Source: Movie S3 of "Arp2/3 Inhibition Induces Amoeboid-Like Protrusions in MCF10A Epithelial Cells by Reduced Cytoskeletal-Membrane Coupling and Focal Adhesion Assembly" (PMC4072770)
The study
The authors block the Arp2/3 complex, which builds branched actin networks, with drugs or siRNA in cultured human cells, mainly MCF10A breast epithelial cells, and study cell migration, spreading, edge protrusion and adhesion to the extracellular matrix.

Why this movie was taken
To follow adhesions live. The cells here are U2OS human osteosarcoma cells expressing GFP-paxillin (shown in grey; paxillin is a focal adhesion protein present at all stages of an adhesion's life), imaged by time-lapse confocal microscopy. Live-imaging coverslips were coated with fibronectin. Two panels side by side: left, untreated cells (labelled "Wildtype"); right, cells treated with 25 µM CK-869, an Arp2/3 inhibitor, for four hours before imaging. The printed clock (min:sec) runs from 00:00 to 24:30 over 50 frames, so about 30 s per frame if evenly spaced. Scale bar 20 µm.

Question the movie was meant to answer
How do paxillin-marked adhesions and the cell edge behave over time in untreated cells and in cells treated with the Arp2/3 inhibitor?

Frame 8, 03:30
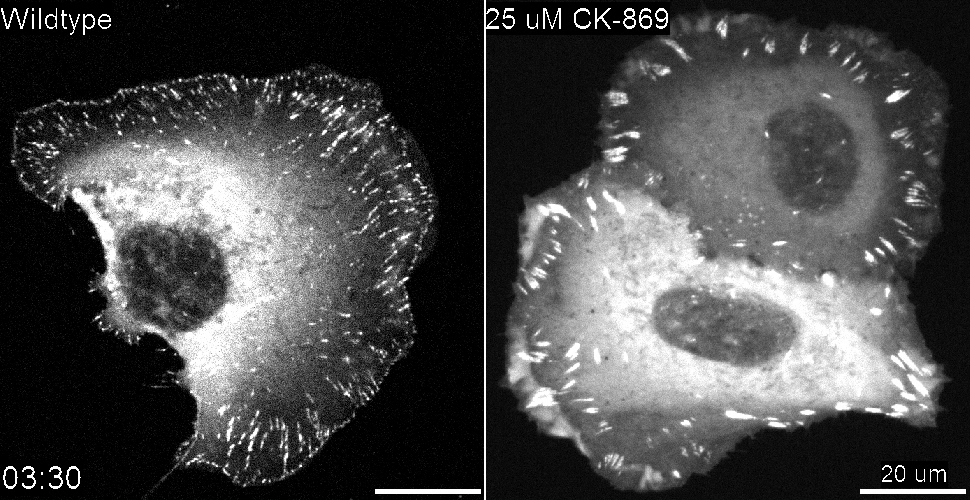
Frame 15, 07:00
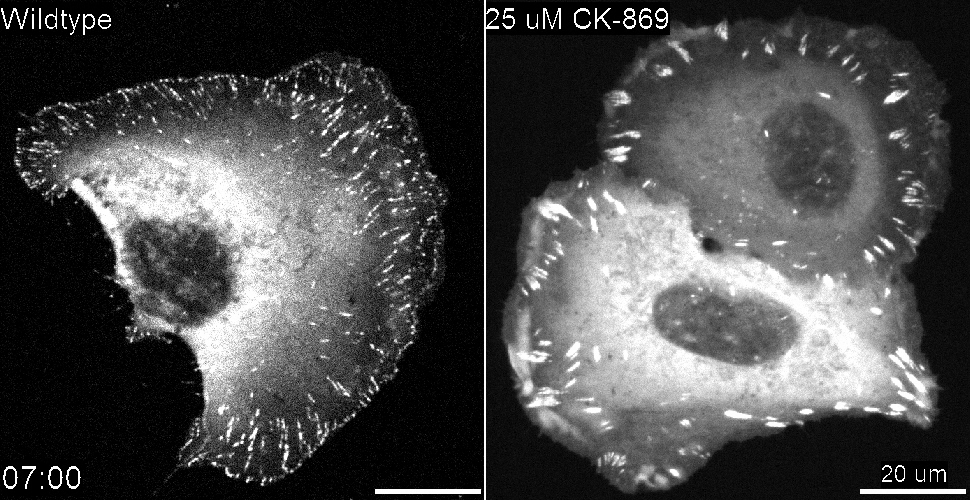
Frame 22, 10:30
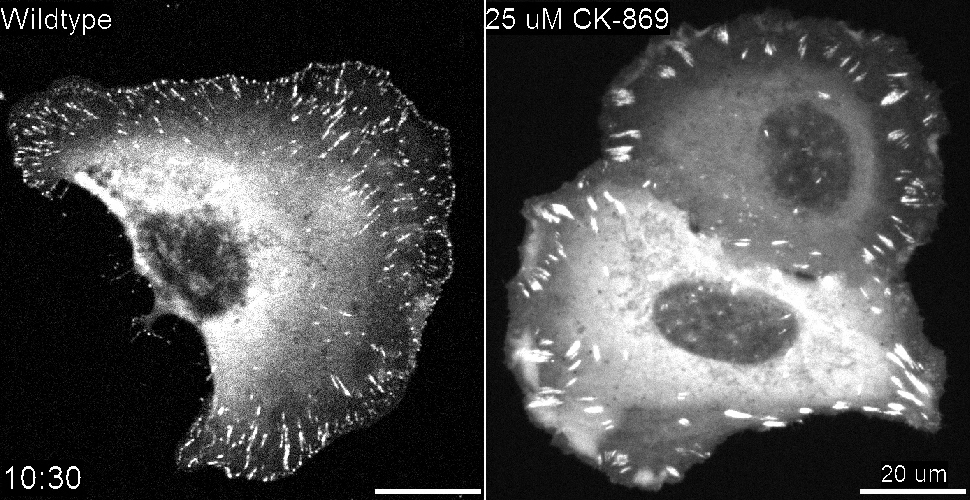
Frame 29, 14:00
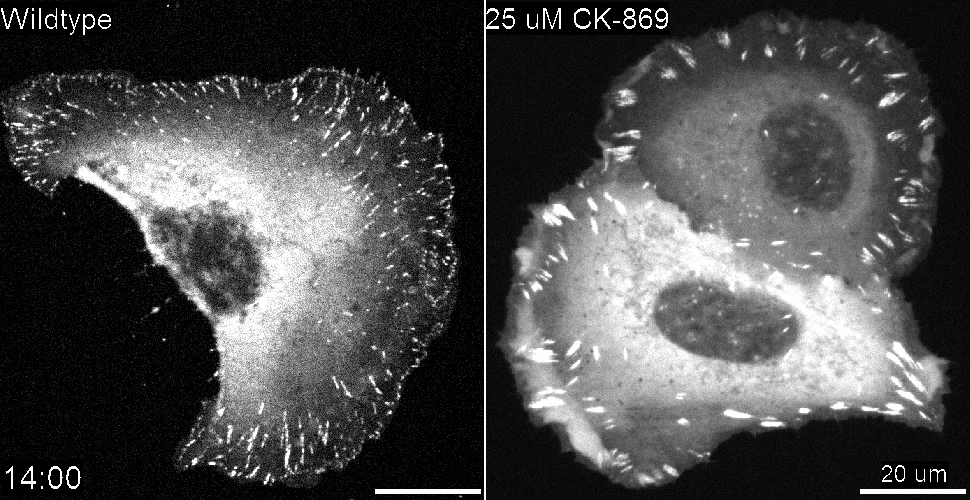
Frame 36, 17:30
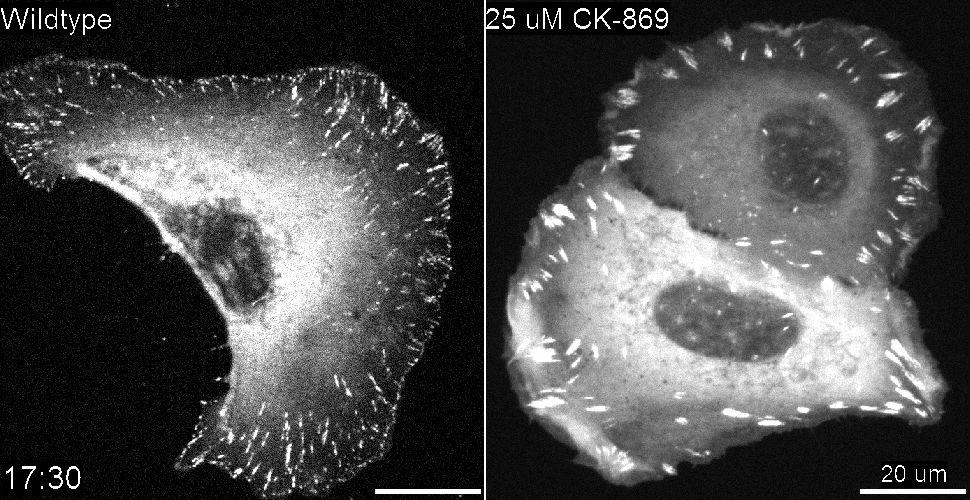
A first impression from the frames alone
Protrusion, and then withdrawal, may pass along the front from one corner to the other. Seen: gains come in sequence, at the top corner by about 03:30, the middle front from 05:00, the lower front from about 08:00-14:00 and the lower corner by 17:30. Withdrawal follows in the same order, first between the top corner and middle by 14:00, then the middle by 17:30, then the middle to lower front by 18:30. Inference: this could be a lateral wave of actin assembly followed by contraction, as reported in other cell types, rather than independent fluctuations. It would mean that local gain at the front depends on a passing excitable state. There is only one pass, and the top corner is active again later.

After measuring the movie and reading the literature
Cell front advances in sequence; wave unproven
In one untreated cell, bursts of edge advance come roughly one after another from the upper to the lower front, but this single pass cannot be told from a chance order of local bursts, the matching withdrawal is partial and cut by a recording gap, and the paper already mentions travelling edge waves in another cell line.

A lateral wave is neither shown nor excluded. The tests it most needs, repetition in other untreated U2OS cells and imaging of actin regulators and myosin, cannot be run here, and 12 of 13 valid directional tests came out negative.

What is seen is one pass in one cell. The fan-shaped cell advances to the right while its rear retracts on the left. Half-gain times run top corner to lower front at frames 10, 14, 15, 19 and 25, in order in 5 of 5 sectors, though I chose the sectors after seeing the map. Drift and threshold do not explain this.

The advance is patchy. Patches are mostly 20-30 µm wide, the middle fires before the top-middle, and 3 of 7 tilt downward. Six patches gave a rank correlation of 0.83, but I had left out a late top patch before the gap; with it the value is 0.14. A second mapping gives 0.86. At a lower threshold the patches merge into one tilted object, which favours a wave.

Against direction-symmetric noise, only the time of maximum extent passed, in one mapping (p = 0.004) and not in the other (p = 0.29). On a synthetic wave this was the least sensitive statistic, while peak time and centroid detected it well and were negative in the cell.

Withdrawal is weaker. The top dips by 1-2 µm and mostly recovers, the middle and mid-lower lose about 2 µm, and the lower front loses almost nothing. The largest step lies between frames 37 and 38, labelled 30 s apart but equal to about 5-8 ordinary intervals. The reader's withdrawal at 18:30 falls in that unrecorded interval.

The time base is also doubtful. Figure 5A shows the same cell, and by eye its 26:00 and 33:00 panels match frames 27 and 34, which means one minute per frame. Speeds are uncertain twofold.

The paper uses this movie only for nascent adhesions, but reports that about 20% of untreated MCF10A cells have lamellipodia moving as a wave around the perimeter. PMC3914813, opened in passages, reviews lateral waves and travelling bulges in other cells. What would be new is one more example in U2OS.

My reading: mostly ordered local bursts 60%, a real lateral wave 25%, a change of migration axis 15%. Cause is untested in all three. The firmer result is practical: the movie has a hidden gap, and its clock disagrees with the figure.

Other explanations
1. A true lateral protrusion wave, about 25%. For: the evidence listed against the best explanation; edge waves are known in other cells. Against: 1 pass in 1 cell, 12 of 13 directional tests negative, patch order falls to 0.14 with the late top patch. A noisy single wave could still fail these tests, so it is not excluded.
2. A slow change of shape and migration axis giving sector order, about 15%. For: steady rear loss of about 20 µm2 per frame and late gain at the top. Against: bursts are brief and local. Not separately tested.
3. Contraction passing along the front behind the wave: not supported. Top recovers, lower front hardly withdraws, timing is out of order, and the largest step is in the gap. Myosin was not imaged or inhibited in this cell type.
4. Artefact: drift and threshold rejected for the gain. The abrupt withdrawal at 18:30 is produced in part by the gap.

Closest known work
Nearest, opened: PMC4072770 (source). Same kind: protrusion translocating as a wave along the perimeter. Differs: MCF10A, phase contrast, about 5 min sampling. Left as new: at most one possible pass in one U2OS cell at finer sampling, unproven.
PMC3914813, passages opened: cites lateral waves around spreading cells and bulges travelling laterally along lamellipodia in a variety of cell types; offers an excitable-lamellipodium model. Differs: model, not U2OS. The primary papers it cites were not opened.
PMC6091976, passages opened: cites transverse wave propagation as a known motility mode.
PMC3080874, passages opened: circular dorsal ruffle waves that do not need myosin; a different structure.
PMC7380942 and PMC3206032: search abstracts only. PMC3542403: not available.

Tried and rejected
Drift and threshold as the cause of the gain order: rejected. Constant-speed smooth wave: poor fits. Consistent tilt within patches: 3 of 7. Maximum-extent time as proof: set aside, fails in the second mapping and is the least sensitive on the positive control. Six-patch rank correlation: not robust to the seventh patch. Other movies as replicates: unsuitable. CK-869 panel: smaller, scattered edge changes (mean speed 0.30 against 0.42 µm/min), no front-length band by eye; directional tests were not run on it. Needed but impossible here: more untreated U2OS cells, longer recording, actin/WAVE and myosin markers.

